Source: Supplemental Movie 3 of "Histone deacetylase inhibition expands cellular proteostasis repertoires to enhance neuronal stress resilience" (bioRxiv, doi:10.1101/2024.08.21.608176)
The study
The authors use the sensory neuron PVD of living C. elegans, which has a branched dendritic arbor, to study how neurons cope with disturbed membrane trafficking or protein folding.

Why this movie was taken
It compares one dendritic cargo and one endosome type in wild type and in a rab-10 mutant, which lacks a Rab protein of recycling endosomes. DMA-1::GFP (green in composite) is a transmembrane receptor that promotes dendrite branching; mScarlet::RAB-11.1 (red in composite) marks another kind of recycling endosome. Yellow means overlap. Top row: wild type; bottom row: rab-10. Columns: composite, DMA-1 alone, RAB-11.1 alone (both grey). The field covers the PVD cell soma and proximal primary dendrite, in a single focal plane of a levamisole-anaesthetised L4 worm, anterior left, dorsal up. Two-colour images every 600 ms; 200 frames in the file, no printed clock. Scale bar 5 µm. The round spot at the upper left of the bottom panels and the green block at far right are not explained in the paper.

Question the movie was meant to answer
Where are DMA-1 and RAB-11.1 in the soma and primary dendrite, how do they move, do they coincide, and does this differ between the two genotypes?

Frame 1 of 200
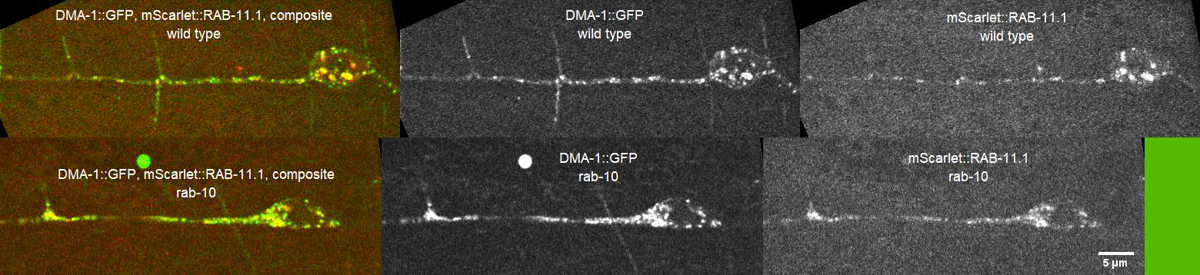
PVD is a sensory neuron whose primary dendrite sends secondary branches up and down beneath the skin. DMA-1, made in the soma, must be exported and inserted into the dendrite surface, where, from other work, it binds skin-derived ligands to drive branching. Endocytosed receptor can be recycled or degraded. RAB-10 and RAB-11.1 mark different recycling compartments, so this comparison asks where DMA-1 goes without RAB-10 and whether RAB-11.1 endosomes carry it.

In wild type, the soma holds separate DMA-1 puncta around a dim area, probably the nucleus, and several of the largest also carry RAB-11.1. The thin primary dendrite is studded with DMA-1 puncta, while RAB-11.1 is sparser and fainter there. DMA-1 also extends along secondary branches, consistent with delivery to their membrane.

In the rab-10 neuron, DMA-1 crowds the anterior side of the soma and packs roughly the first 13 µm of dendrite, apart from a narrow gap, with another accumulation at a triangular, branch-point-like swelling nearly 30 µm from the soma. RAB-11.1 is enriched in the same places, so the two overlap broadly, though such crowding cannot prove shared endosomes. The dim stretch between may partly be dendrite leaving the focal plane. Whether the packed cargo is stalled or moving cannot be judged from one frame.

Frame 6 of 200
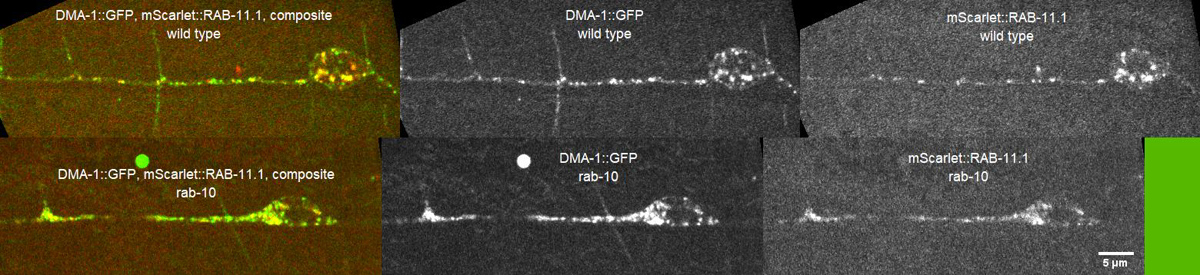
Over these 3 seconds, some of the DMA-1 cargo in the rab-10 neuron proves mobile, so the crowded dendrite is not simply a frozen deposit. A gap of roughly 2 µm between the densely packed proximal dendrite and the next DMA-1-rich stretch gains small puncta, looks emptier again, and is largely filled by the end. The packed region beside it is also rearranged between frames. Motor-driven vesicles are the likely cause, since motors moving at about 1 µm/s would cover this distance in a few frames. The puncta are too crowded to follow individually, so their direction is unclear. RAB-11.1 is too faint here to show whether it travels with them.

The mutant's larger accumulations, at the anterior soma and triangular swelling, persist, so local movement does not visibly clear them in this time.

In wild type, the large soma puncta carrying both markers stay largely in place, and most bright dendritic DMA-1 puncta do too. One RAB-11.1 spot just above the dendrite remains without evident DMA-1.

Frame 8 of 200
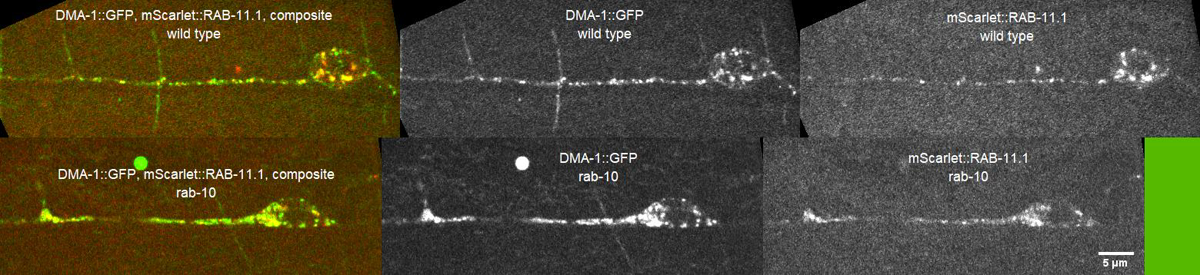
The rab-10 dendrite keeps reshuffling DMA-1 cargo over these 1.2 seconds, without any visible net clearance. Between the soma and the dim stretch, separate puncta merge into a more continuous run, yet two narrow, cargo-poor gaps about 1 µm wide stay nearly in place. Carriers probably shift mainly within crowded clusters, although unresolved vesicles or slight focus changes could also alter the pattern, and no single punctum can be followed. The soma accumulation and the triangular swelling persist, with RAB-11.1 still enriched in both.

Some DMA-1 also marks a thin oblique process crossing the mutant dendrite. It looks smooth and has no evident RAB-11.1, as expected for receptor in the membrane of a side branch, so export may not be fully blocked. This focal plane cannot confirm that it is a branch.

In wild type, the large double-positive soma puncta and most dendritic DMA-1 puncta hold position, and the RAB-11.1 spot above the dendrite still lacks evident DMA-1.

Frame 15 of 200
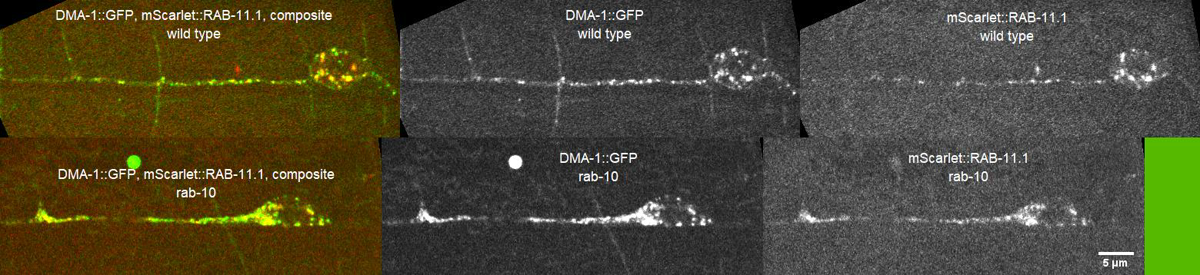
A carrier in the rab-10 dendrite now makes a run that can be followed. A punctum waiting at the inner edge of the outer cluster holds both DMA-1 and RAB-11.1. It leaves about a second into this interval, crosses the outer gap and joins the packed proximal region, moving some 2.5 µm toward the soma in 2.4 seconds, about 1 µm/s. Its departure widens the gap from roughly 1 µm to 2 µm or more, so the gap is a passing space between carriers, not a fixed barrier. The other narrow gap, nearer the soma, becomes less distinct.

The mutant neuron drifts anteriorly by less than 1 µm, the opposite way, so drift cannot produce this run, and its speed fits a microtubule motor. From other work, microtubules in the anterior PVD dendrite mostly point their minus ends away from the soma (PMC4669152), so a kinesin is the likelier motor for movement toward it.

The accumulations at the anterior soma and triangular swelling persist with RAB-11.1, so this traffic brings no visible clearance.

Wild-type soma and dendritic puncta show no comparable rearrangement, and the RAB-11.1 spot above the dendrite still lacks evident DMA-1.

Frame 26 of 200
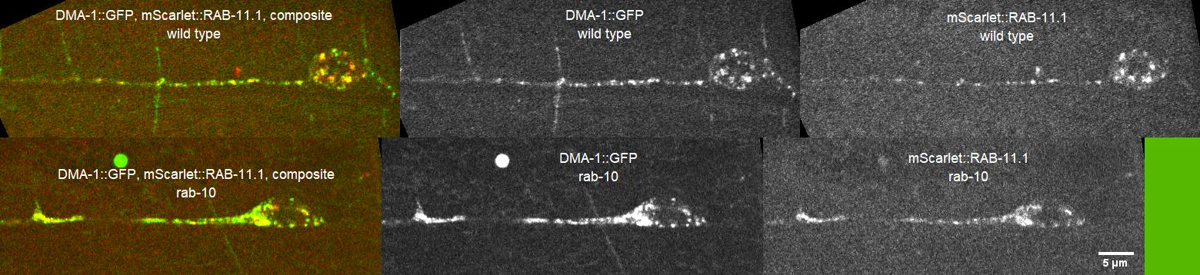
The rab-10 dendrite also sends cargo away from the soma. About 2 seconds in, a punctum carrying both DMA-1 and RAB-11.1 leaves the packed proximal region, moves roughly 2 µm into the outer gap at about 1 µm/s, and stops there for the rest of the interval. The gap is therefore bridged from the soma side, leaving a break of about 1 µm beside the outermost cluster. The previous run went the other way, so this short stretch has two-way traffic. With minus ends mostly outward, dynein is the likelier motor here.

The packed region nonetheless gains no ground: its anterior edge moves by less than 1 µm, about as far as the soma, triangular swelling and oblique process, so the neuron as a whole has drifted. The dim stretch beyond does not visibly fill. Cargo is therefore mobile locally without detectable net export over 6.6 seconds, although single vesicles too faint to see could still cross. RAB-11.1 stays enriched in both main accumulations.

In wild type, a small DMA-1 punctum without evident RAB-11.1 creeps about 2 µm toward the soma, at roughly 0.3 µm/s, in the last few micrometres of dendrite before the cell body. The large double-positive soma puncta, the DMA-1-marked side branches and the isolated RAB-11.1 spot persist.

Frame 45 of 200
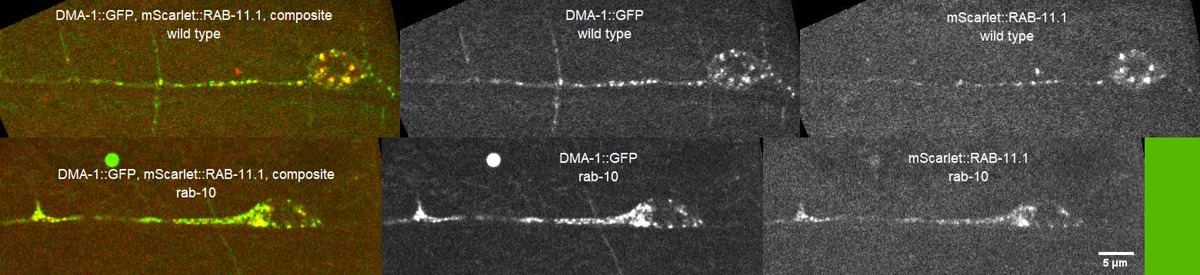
The dim stretch of the rab-10 dendrite, between the packed proximal part and the triangular swelling, now shows DMA-1. A faint, fairly even line appears over the first half of these 11.4 seconds, then becomes patchier, while the nearby end of the swelling's bright tail dims. Some receptor may be leaving that tail, but no punctum can be followed from it across the stretch. The swelling's dorsal point and the upper soma outline also become clearer, so the neuron probably tilted or shifted in focus, which could reveal receptor already there. The stretch is neither empty nor clearly a transport block, and its brightening cannot be counted as export.

The punctum parked in the outer gap, still carrying both markers, creeps back about 1.5 µm toward the soma over some 7 seconds and rejoins the packed region, so one carrier can reverse. Both main accumulations persist with RAB-11.1 enriched.

The wild-type dendrite proves mobile too. From about 4 seconds in, a DMA-1 punctum without clear RAB-11.1 leaves its resting place just on the soma side of the branch point and advances toward the soma at about 0.35 µm/s. Near the end, a RAB-11.1-rich punctum runs about 2 µm the other way in 3 seconds. Most bright puncta, including the double-positive soma puncta, stay put, and the isolated RAB-11.1 spot still lacks evident DMA-1.

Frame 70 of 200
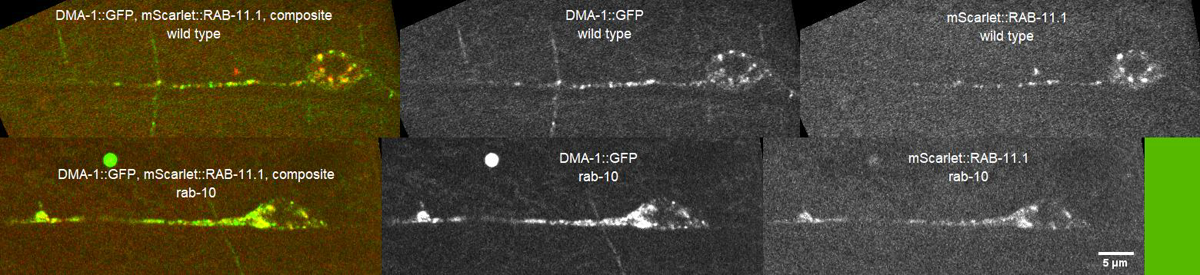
The rab-10 dendrite keeps trafficking DMA-1 locally without clearing its load. The outer gap fills with puncta over about 5 to 10 seconds, reopens to 1-2 µm, then is partly bridged again, while the cluster beyond stays roughly in place. At least part of the filling comes from the soma side: a DMA-1 punctum seems to move about 2.5 µm away from the soma at roughly 0.5 µm/s. In the tail beside the swelling, DMA-1 cargo spreads the other way, toward the soma, at about 0.35 µm/s, and further DMA-1 creeps into the swelling from the dendrite beyond it. The swelling therefore exchanges cargo on both sides instead of only storing it.

The dim stretch loses much of the patchy DMA-1 it had gained. With the swelling's dorsal point fading and the dim, probably nuclear, area of the soma becoming clearer, this favours the focus or tilt explanation over lasting export. Both main accumulations persist with RAB-11.1.

The wild-type soma now shows its puncta more clearly ringing the probable nucleus, again perhaps a shifted optical section. The DMA-1 punctum travelling toward the soma stops after about 3.5 µm in all and then pauses. In the ventral side branch, one DMA-1 punctum stays about 5 µm from the primary dendrite, so receptor clusters or carriers can pause there. The isolated RAB-11.1 spot still lacks evident DMA-1.

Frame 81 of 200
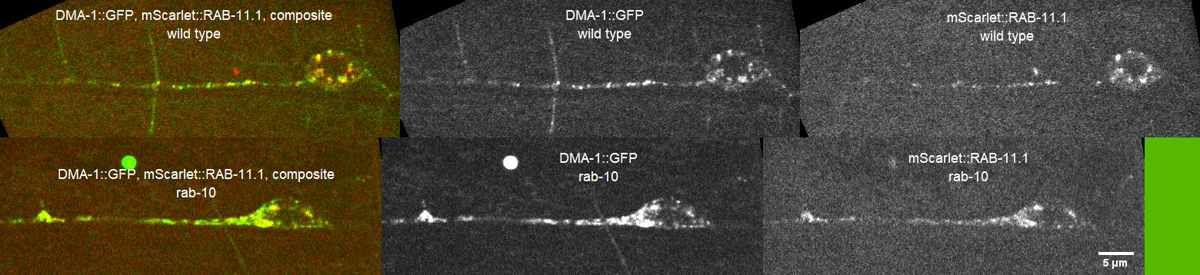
The rab-10 neuron still holds its DMA-1 at the anterior soma and the triangular swelling over these 6.6 seconds, while cargo in the proximal dendrite keeps regrouping without visible clearance. The swelling's dorsal point sharpens, and a faint DMA-1-marked process now rises from it, supporting the idea that receptor and RAB-11.1 are concentrated at a branch point. The dim stretch regains a weak DMA-1 line as the upper soma outline also becomes clearer, so a renewed focus or tilt change is more likely than a burst of export.

The wild-type dendrite shows two behaviours. Its brightest DMA-1 puncta beside the branch point hold position, probably anchored or paused. Between two of them, a fainter DMA-1 punctum travels away from the soma: starting beyond the branch point, it covers about 3 µm in the first 3 seconds, roughly 1 µm/s, and disappears into the next bright punctum. This is an outward-bound carrier, of a kind that could supply more distal dendrite, and RAB-11.1 is not clearly detectable on it. The punctum in the ventral branch stays in place but varies in brightness, and the isolated RAB-11.1 spot still lacks evident DMA-1.

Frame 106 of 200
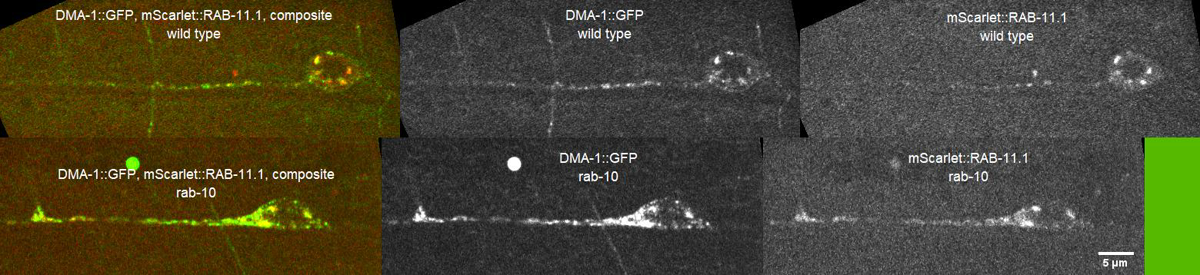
The rab-10 neuron keeps its proximal dendrite supplied with mobile DMA-1 cargo. Small puncta bridge the outer gap within about 7 seconds, at least one probably moving about 2 µm toward the soma, and over the next 8 seconds the stretch stays a mostly continuous, uneven chain instead of reopening widely as before. In the tail beside the swelling, a punctum carrying both DMA-1 and RAB-11.1 detaches near the end and moves about 3 µm toward the soma at 0.5 µm/s. Because both markers travel together, some mutant cargo probably shares a carrier. The dim stretch beyond shows no lasting gain, so this traffic is not evidence of export across it.

The triangular swelling keeps both markers and shows a taller dorsal point. The soma's probable nucleus also becomes clearer, with double-positive puncta around it, so a shifted optical section could explain both changes.

The wild-type dendrite dims in both markers, but bleaching or focus could cause this without cargo leaving. One DMA-1 punctum without evident RAB-11.1 nevertheless starts a long run about 6 seconds in, covering about 3 µm toward the soma at 0.4 µm/s by the end. The ventral-branch DMA-1 punctum has held position for about a minute, favouring an anchored or long-paused cluster. The isolated RAB-11.1 spot still lacks evident DMA-1.

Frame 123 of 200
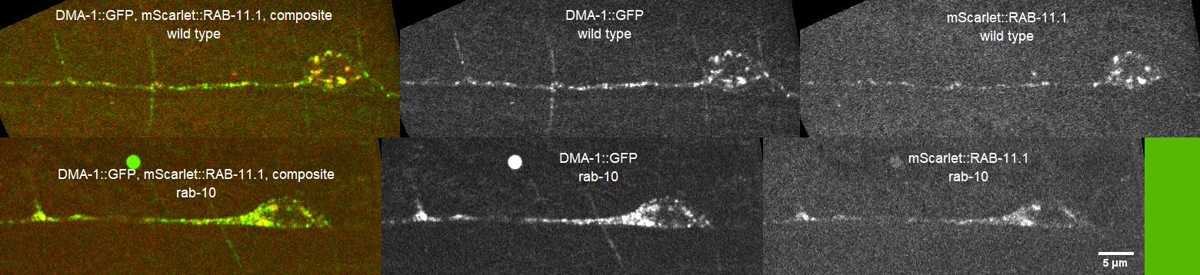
The wild-type neuron turns out to hold much more dendritic cargo than the last frames showed. Both markers dim to a minimum, then within about a second, some 2 seconds before the end of this interval, DMA-1 puncta brighten along the whole primary dendrite, up to its junction with the soma. The soma's double-positive puncta, the side branches and a process leaving its posterior side sharpen too, and RAB-11.1 puncta reappear in the dendrite. Such a simultaneous gain points to the neuron returning to focus, not a burst of export, so the earlier dimming was mainly focus rather than bleaching. The isolated RAB-11.1 spot instead weakens, so it probably lies at another depth, perhaps outside PVD, and is weak evidence for a DMA-1-free dendritic endosome.

Before the refocus, the travelling wild-type DMA-1 punctum passes a stationary one and continues another 3 µm toward the soma, completing about 6 µm in 16 seconds. Bright resting puncta therefore do not block the dendrite.

The rab-10 neuron keeps both markers concentrated at the anterior soma and branch-point swelling. Its proximal DMA-1 chain becomes more even and the swelling's dorsal process clearer, but the dim stretch gains no lasting cargo. Even in better focus, wild-type cargo remains spread along the dendrite, without the mutant's proximal crowding.

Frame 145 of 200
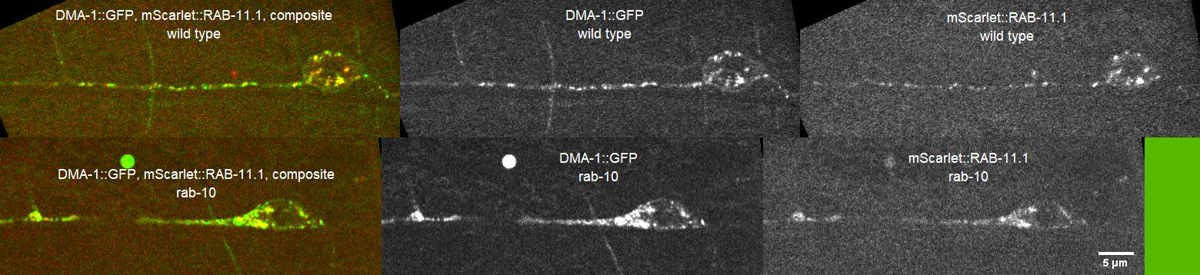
The rab-10 neuron keeps both markers at the anterior soma and branch-point swelling, while its proximal DMA-1 cargo loses the even chain of the last note. Separate puncta and a narrow gap return within about 7 seconds, then the inner part becomes more continuous, as expected if carriers keep regrouping locally. In the swelling's tail, DMA-1 cargo moves more than 3 µm toward the soma over the last 7 seconds, at about 0.5 µm/s, so the branch-point store also sheds cargo. The outermost proximal part instead turns faint and blurred, and the dim stretch beyond is almost dark by the end. The swelling's dorsal point shrinks at the same time and RAB-11.1 in the dim stretch falls too, so this end of the dendrite probably left focus rather than losing cargo. The empty stretch therefore still cannot be read as a transport block.

The wild-type dendrite shows co-transport. Far anterior to the branch point, a bright punctum carrying both DMA-1 and RAB-11.1 moves about 1.5 µm toward the soma, at roughly 0.3 µm/s, and stops. Other puncta lack one marker, so signal crossover alone does not explain the match. Most spaced puncta stay in place. The isolated RAB-11.1 spot remains visible but dimmer than early in the movie, and still lacks evident DMA-1.

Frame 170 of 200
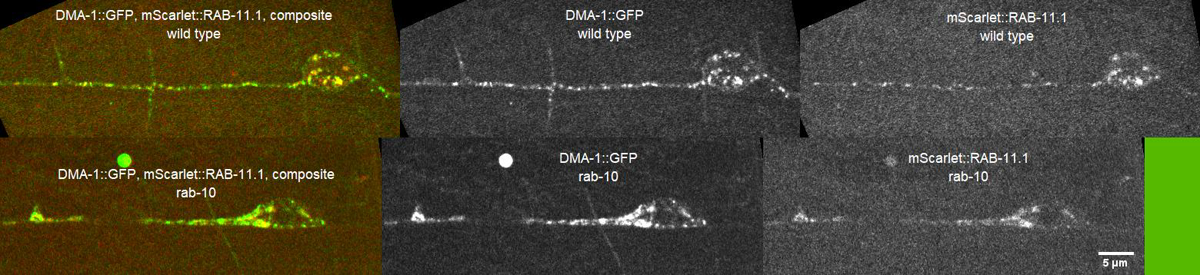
The wild-type neuron now shows DMA-1 as discrete puncta in side branches and in the process leaving the posterior of the soma, as well as along the primary dendrite. A small focus or tilt change probably revealed these clusters, since the soma puncta sharpen too. In the ventral branch, the outer punctum fades with the rest of that outer part early in this interval. It had kept its place for about 90 seconds, so loss of focus explains the fading better than departure, and it remains a good candidate for an anchored cluster. Transport continues beside these fixed puncta: just anterior to the branch point, a DMA-1 punctum with weak RAB-11.1 runs nearly 4 µm toward the soma in 6 seconds, then stops. The isolated RAB-11.1 spot dims further.

The rab-10 neuron keeps regrouping proximal DMA-1. Within about 7 seconds, its blurred outer end becomes a more even chain, then breaks up, leaving a gap of 1-2 µm by the end. In the swelling's tail, one DMA-1 punctum moves about 3 µm toward the soma, and another later starts back toward the swelling, without clear RAB-11.1, so exchange there is two-way. The swelling regains its dorsal point and the soma's probable nucleus clears, so focus contributes too. Both main accumulations persist with RAB-11.1, without visible clearance.

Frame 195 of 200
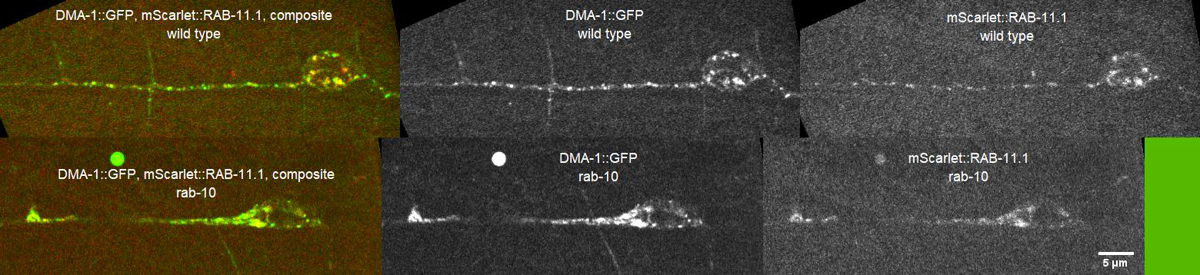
The rab-10 neuron keeps regrouping DMA-1 over these 15 seconds without visibly clearing it. Narrow breaks, together spanning 1-2 µm, open in the inner proximal dendrite close to the oblique process about 8 seconds in and fill again between roughly 10 and 13 seconds, leaving a nearly continuous chain. The neuron drifts anteriorly by only about half a micrometre. Further out, a punctum carrying DMA-1 and weaker RAB-11.1 creeps about 1.5 µm toward the soma over 9 seconds. The outer cluster instead softens into a faint taper, probably from defocus, and gives no evidence of export. Both main accumulations persist with RAB-11.1.

The wild-type dendrite carries both markers both ways. Anterior to the branch point, a RAB-11.1-rich punctum with weaker DMA-1 finishes a run away from the soma in the first 2 seconds. About 5 seconds in, a DMA-1-rich punctum, probably with RAB-11.1, runs some 2 µm toward the soma at about 0.6 µm/s. In the ventral branch, a DMA-1 punctum about 2 µm from the primary dendrite holds position throughout, so receptor clusters can remain at one place there.

Near the end of the movie, the genotypes differ mainly in distribution: spaced puncta and labelled branches in wild type, proximal and branch-point crowding in rab-10. RAB-11.1 overlaps some wild-type puncta and most of the mutant's crowded regions, and in some carriers the two move together.

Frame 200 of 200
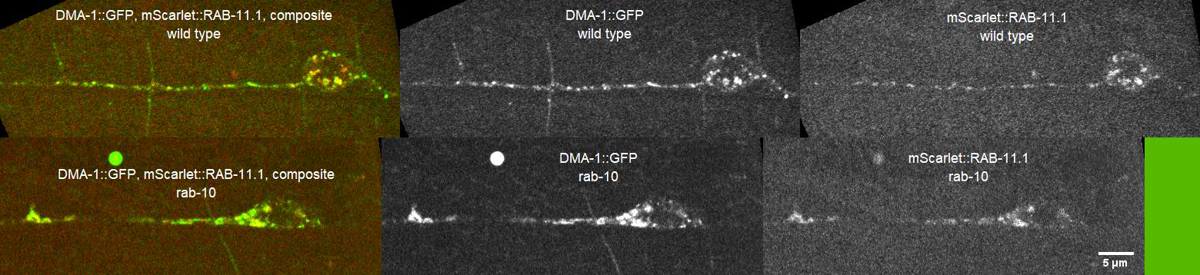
The rab-10 neuron is also rearranging cargo in the short tail beside its branch-point swelling, not only near the soma. Over these 3 seconds, a nearly continuous run of cargo separates as a RAB-11.1-rich punctum with weaker DMA-1 leaves its outer part and moves about 2 µm away from the soma, joining the cargo next to the swelling. It leaves a gap of 1-2 µm before the outer punctum. At roughly 0.75 µm/s while the neuron barely drifts, this is probably a motor-driven run, and it shows that cargo can return to the swelling. The proximal chain also becomes more broken, while both main accumulations persist.

Wild-type soma and dendritic puncta stay largely in place.

Across the movie's two minutes, the wild-type neuron keeps DMA-1 spread along its dendrite and branches, whereas the rab-10 neuron holds most of it at the soma, proximal dendrite and branch point. Both neurons move some cargo toward and away from the soma, so the mutant has not lost motility outright. This fits a need for RAB-10 in distributing the receptor. Some moving puncta carry both DMA-1 and RAB-11.1, but whether such endosomes hold most of the backlog, and which transport step fails, remains unresolved from one neuron per genotype.

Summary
PVD makes DMA-1 in its soma and must distribute it along the dendrite, where, from other work, it binds skin-derived ligands to drive branching. Over about two minutes, the wild-type neuron keeps DMA-1 in soma puncta around the probable nucleus, in spaced dendritic puncta and along side branches. RAB-11.1 marks many large soma puncta and some dendritic ones. Most bright puncta hold position, but fainter ones run 1.5 to 6 µm between and past them in both directions, at about 0.3-1 µm/s. An apparent gain in both markers, within a second at about 71 s, was probably a return to focus.

The rab-10 neuron crowds both markers at the anterior soma, roughly the first 13 µm of dendrite and a branch-point swelling from start to end. Its cargo is nevertheless mobile: gaps of 1-2 µm open and fill as carriers run 1.5 to 3.5 µm toward or away from the soma at about 0.2-1 µm/s, and the swelling exchanges cargo along its tail. The main accumulations never visibly clear. The dim stretch between proximal dendrite and swelling brightens around 20-26 s and is almost dark near 86 s, largely with focus or tilt, so it does not demonstrate a transport block.

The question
The movie answers this largely, for one pair of neurons. DMA-1 is spread in spaced puncta in wild type, but crowded at the soma, proximal dendrite and branch point in rab-10 (frames 1, 81, 200). A second rab-10 neuron, in a companion recording from the same study, shows the same soma crowding, though with puncta along its primary dendrite. RAB-11.1 overlaps large wild-type soma puncta and some dendritic puncta, and most mutant accumulations, where crowding hides separate endosomes.

Movement is two-way in both genotypes. In wild type, DMA-1 runs toward the soma (frames 12-28, 33-50, 91-117, 157-167) and away from it (frames 70-75). In rab-10, carriers run toward the soma (frames 8-12, 97-107) and away from it (frames 17-20, 162-173). Some carriers hold both markers as they move, in wild type (frames 120-129) and in rab-10 (frames 8-12, 17-20, 97-107). Other wild-type puncta carry DMA-1 without evident RAB-11.1, so crossover is an unlikely general explanation. Shared transport is therefore real for a subset, but its share of all DMA-1 traffic is unknown. The sample of runs is too small, and the crowding too dense, to compare run frequency or speed between genotypes.

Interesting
1. The mutant's backlog is mobile in both directions. From other work, anterior PVD microtubules are mostly minus-end-out (PMC4669152), so dynein and kinesin probably both still pull this cargo. RAB-10 loss may impair sorting or insertion into the membrane rather than movement itself; earlier work found DMA-1 held in intracellular vesicles without RAB-10 (PMC4578882). Confidence is high for local two-way movement, low for the mechanism. Photoconverting DMA-1 in the proximal dendrite, with fast z-stacks, would show whether it leaves, and labelling surface DMA-1 would show whether it is inserted.

2. A thin oblique process crossing the mutant dendrite carries smooth DMA-1 without evident RAB-11.1. Some receptor may still reach branch membrane without RAB-10, but the process could also belong to another labelled neuron. Confidence is low. A PVD membrane marker and surface labelling of an extracellular DMA-1 tag would test this.

3. Moving puncta come in at least two kinds, DMA-1 alone and DMA-1 with RAB-11.1, while large double-positive soma puncta persist around the probable nucleus. The soma puncta could be Golgi-associated sorting sites or slow endosomes. Dominant-negative RAB-11.1 left PVD branching normal in earlier work (PMC4578882), so the double-positive carriers may be a minor or diverted route. Confidence is high for co-movement, low for its importance. Golgi and late-endosome markers, plus acute RAB-11.1 depletion in both genotypes, could test whether these carriers deliver, recycle or merely trap DMA-1.

